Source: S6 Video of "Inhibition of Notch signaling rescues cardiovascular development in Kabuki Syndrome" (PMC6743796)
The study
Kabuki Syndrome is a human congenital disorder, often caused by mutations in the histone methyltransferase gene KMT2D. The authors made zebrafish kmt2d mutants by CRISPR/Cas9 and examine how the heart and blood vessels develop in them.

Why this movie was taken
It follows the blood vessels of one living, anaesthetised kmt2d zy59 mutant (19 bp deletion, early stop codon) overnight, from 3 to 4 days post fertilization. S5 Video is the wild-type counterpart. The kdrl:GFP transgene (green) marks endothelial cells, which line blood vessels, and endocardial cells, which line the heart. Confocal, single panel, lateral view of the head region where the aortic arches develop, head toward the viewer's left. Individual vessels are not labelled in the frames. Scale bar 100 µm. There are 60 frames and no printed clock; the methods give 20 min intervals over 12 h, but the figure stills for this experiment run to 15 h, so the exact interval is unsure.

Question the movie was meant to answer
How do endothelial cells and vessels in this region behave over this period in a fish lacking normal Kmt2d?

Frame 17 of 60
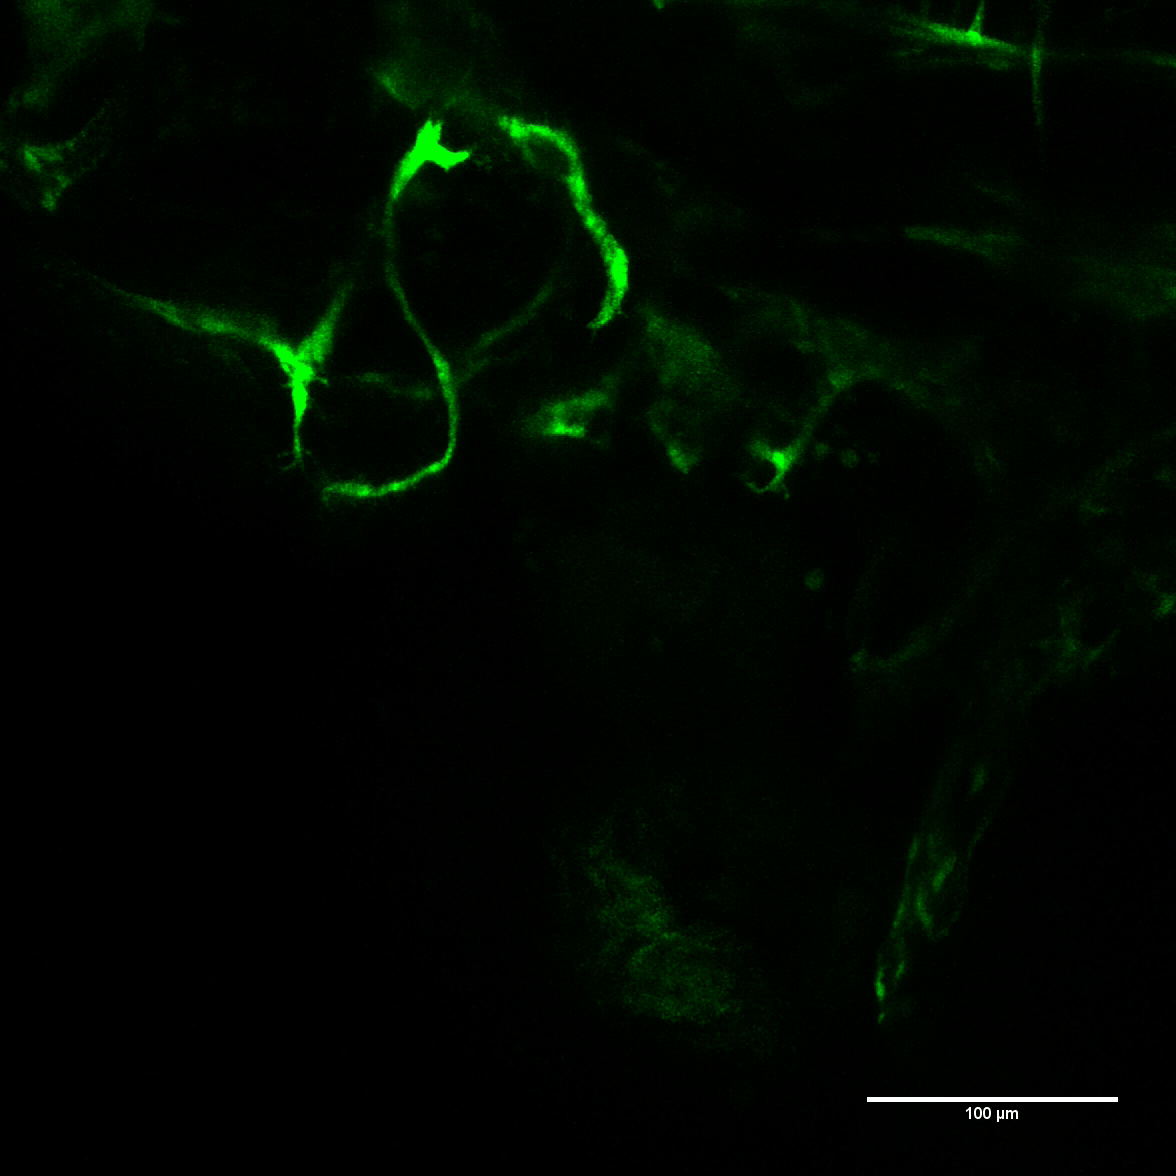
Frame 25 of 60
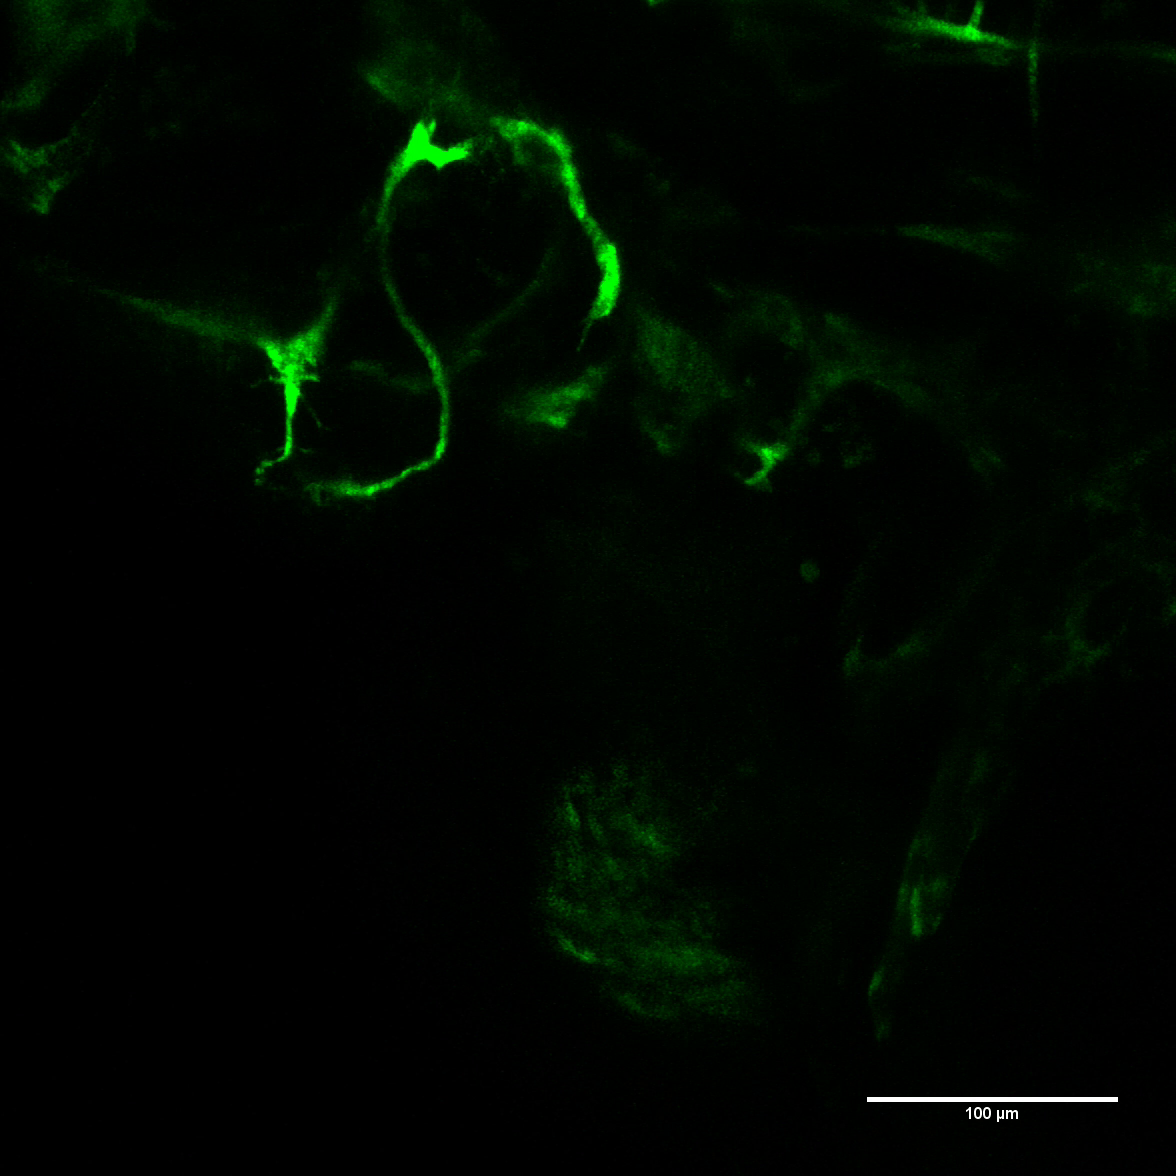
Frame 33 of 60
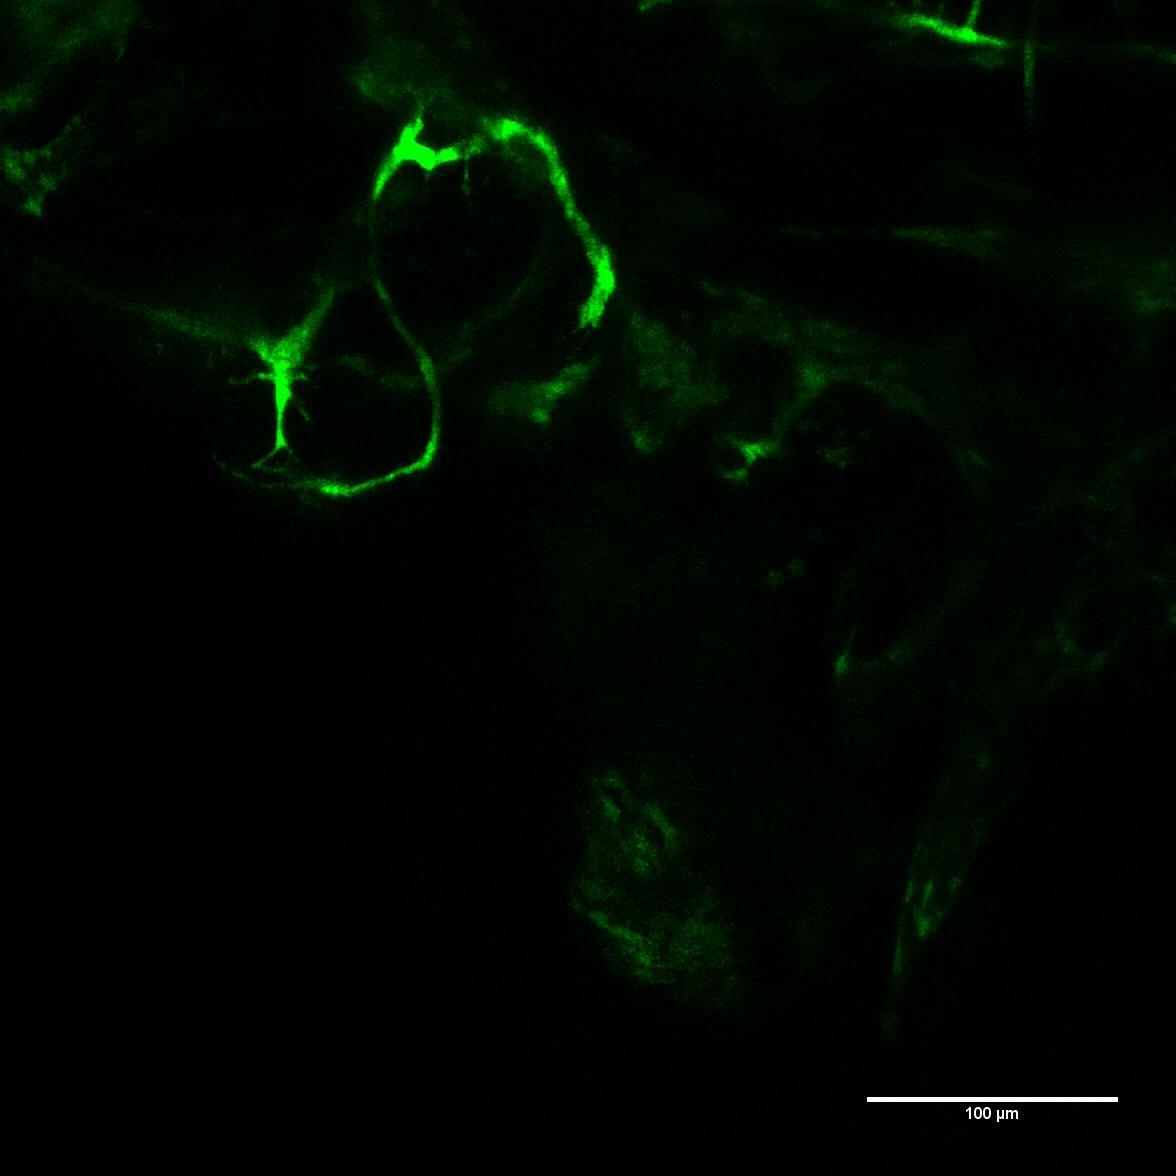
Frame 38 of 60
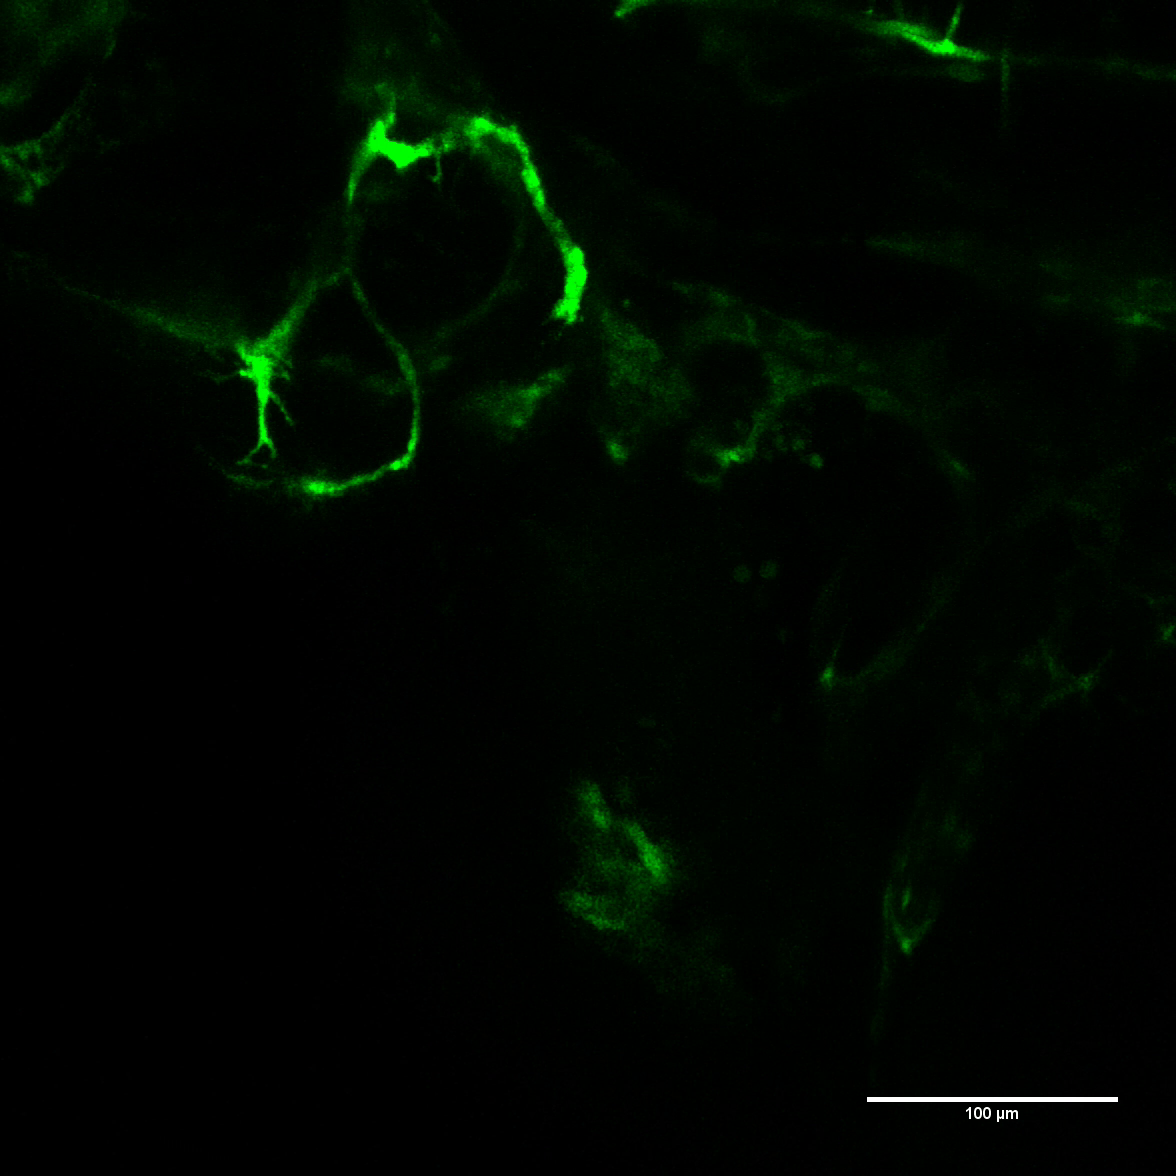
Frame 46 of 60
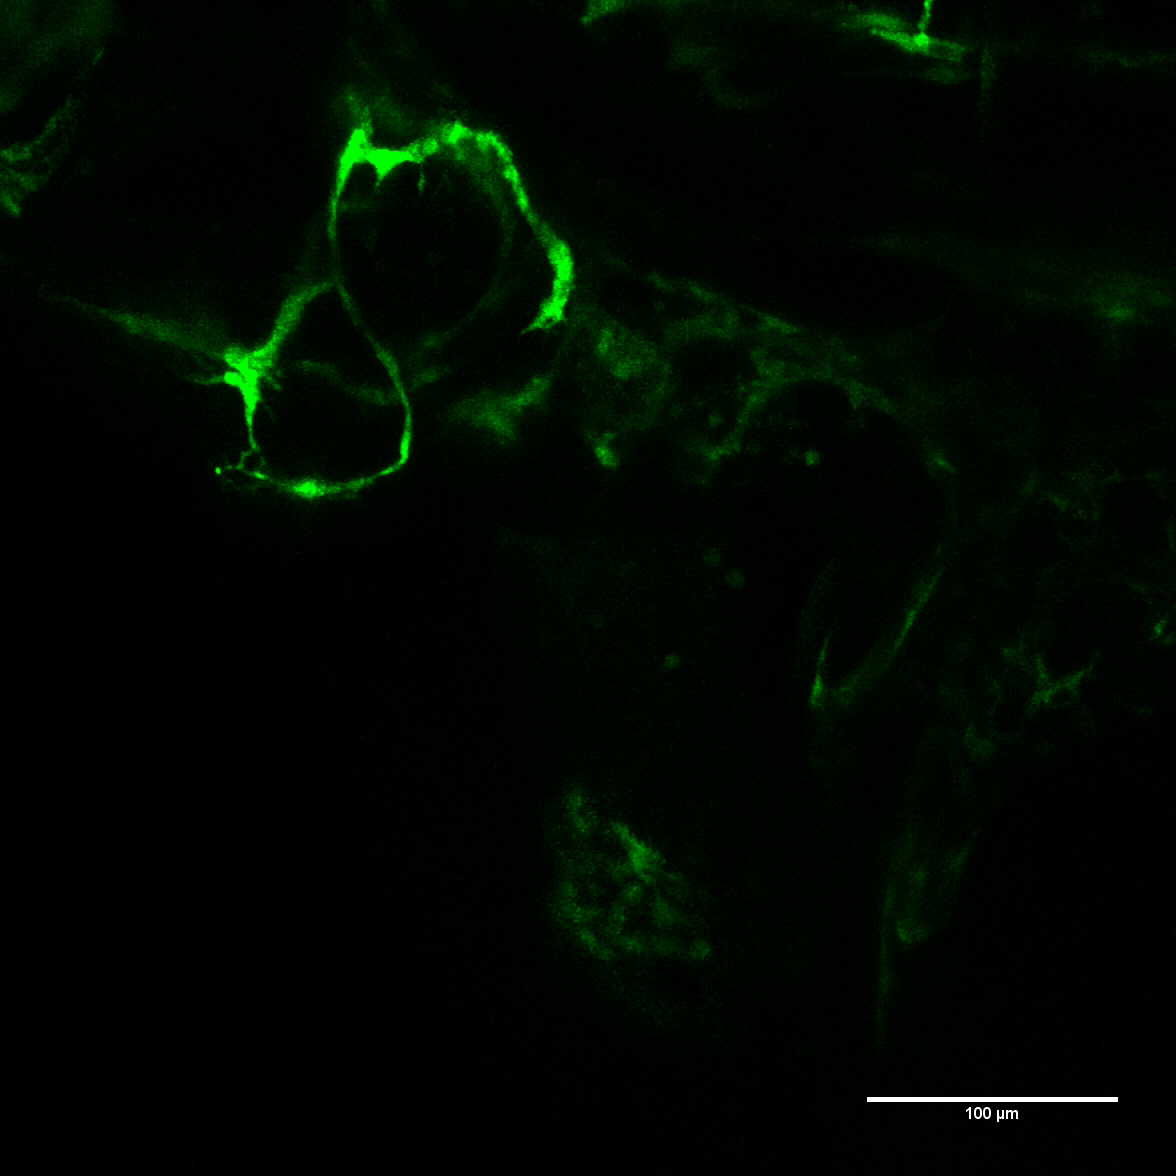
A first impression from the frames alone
The endocardial pattern may begin repeating around frames 21-29, well before the late apparent arrest. Seen: in frames 1-17 the endocardial signal differs in outline and texture between sampled frames. In frames 21-29 it already keeps a similar tall outline with a dense ventral band. It keeps related shapes in frames 31-34 and 38-44, then becomes a smaller, sharply resolved mesh in frames 46-54. Established: a beating heart scanned slowly gives phase-dependent patterns, so repetition suggests slowing or arrest. Inference: contractility may have failed in steps, with weak or regional beating first, then a still, contracted or collapsed chamber. The notes date this only to about frame 44. Drift of the focal plane could explain the shrinking outline but less easily the repetition.

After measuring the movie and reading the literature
Mutant fish heart quiets in steps during imaging
In one mutant zebrafish out of three fish whose heart could be measured, the fluorescent heart pattern stopped changing between scans in steps, which may mean that the heart weakened hours before it stood still, although no heartbeat was recorded.

What is missing comes first: nobody recorded this heart beating, and the movie is a projection without depth. Whether it weakened cannot be tested here.

What can be seen is clear, in one embryo. A beating heart collected slowly by a confocal leaves a different smear in each frame. In this kmt2d mutant the smears start to resemble each other well before the late stillness. Similarity of consecutive heart images rises from about 0.45 in frames 1-14 to 0.6-0.7 through frame 37, 0.87 in 38-44 and 0.95 thereafter. The first rise survives a region that follows the heart and a permutation respecting serial dependence (p 0.009), and brightness does not explain it. It begins at about frame 13-15, earlier than the reader's 21. Around frame 15 a flickering zone between arches and lower heart also quiets, in 4 of 4 quadrants, with no vessel jump or loss of focus. It may be another chamber, but it is unlabelled.

Several results count against reading this as failing contraction. The same-age wild-type heart, presumably beating, is repeatable from its first frame at 0.88, and becomes less so late in the movie. So similarity also depends on which part of the heart is in view. The mutant heart mass moves dorsally as its outline grows. One of two regions flanking the upper zone quiets too, at frame 18, and after brightness normalisation the upper step is modest. A younger mutant shows no change in 35 frames, which shows only that the pattern is not inevitable. In all, 1 of 3 measurable hearts shows the rise, and there is no second mutant of this age.

I put stepwise loss of motion at about 55% and changed depth or position at about 35%. Complete arrest at frame 14 or 21 is unlikely, because similarity still dips to 0.41 and two-frame gaps can match better than one-frame gaps.

I found nothing on this in the paper. Its mutant stills for this experiment show no clear heart; it reports moderate bradycardia, severe edema by 4 dpf and small, endocardium-filled ventricles. The nearest paper opened, PMC6858381, shows repeated fluorescence imaging lowering heart rate and disturbing rhythm in 3 dpf zebrafish; prolonged tricaine also depresses the heart, and this fish was in 150 mg/L. A stepwise decline would thus be a new instance of a known kind of event, with cause untested. Its value is a caution: late vessel behaviour in S6 may come from a fish with a failing heart. Fast heart movies between stacks, in mutant and wild-type siblings, would decide.

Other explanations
1) Depth or position change: the mass rises dorsally, a different part of a normally beating heart is projected, and the upper zone leaves the stack; about 35%, raised because S5 shows correlation can change by itself, the brightness-normalised upper step is small and a flank also quiets. For: about 26 um centroid shift; mutants develop large pericardial edema by 4 dpf (S2 Fig). Against: in-plane movement is excluded by the tracked ROI, vessels show no jump, and the end state is almost static. Depth is not excluded. 2) Phase aliasing with a regular beat, about 5%: could give repetition without arrest; three steps unlikely. 3) Complete arrest already at frame 14 or 21, about 3%: against, frames 15-37 stay at 0.41-0.85, and in frames 21-29 lag 2 (0.77) exceeds lag 1 (0.72). 4) Noise or brightness, about 1%: dim late frames match at 0.95. 5) Duplicate or spliced frames, under 1%: every consecutive pair differs by 2.1-4.2 grey levels.

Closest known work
PMC6858381 (opened in passages), nearest: repeated high-dose fluorescence stacks of 3 dpf zebrafish hearts raise then lower heart rate, disturb rhythm in 5 of 6 fish and reduce ventricular ejection. Same: imaging-associated decline at this age. Differs: myl7:GFP, not kmt2d mutants, about 1.6-2 h, heart rate measured. PMC4526548 (opened in passages): 200 ug/ml tricaine at 24-72 hpf severely reduces heart rate and blood velocity, with edema; different age and dose, not mutants. PMC11413934 (opened in passages): hypoxic arrest in 5 and 10 dpf larvae scored from both chambers; passages read give no chamber order. PMC6743796 (source, opened): bradycardia and edema, no progressive failure. PMC4813342 (abstract only): mouse Kmt2d loss alters calcium handling. Left as new: only the dated, stepwise change of the heart pattern in this one published mutant movie.

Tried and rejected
Repetition as a stand-alone sign of slowing: rejected, since S5 is repeatable from the start. Rising correlation as an automatic effect of imaging: not seen, S5 falls late and S4 does not change. Start at frame 21: replaced by 13-15. In-plane movement as the cause: rejected by the tracked ROI. Quieting strictly confined to the upper zone: not upheld, as one of two flanks also falls. Vertical/horizontal gradient ratio: falls in S6 and in S5, so not diagnostic. Upper-zone correlation: near the empty-region level in places, so differences were used. Whole-fish focus loss: vessel sharpness steady near frame 15. First lag analysis gave no output and was redone. S8, S11, S12: no measurable heart.

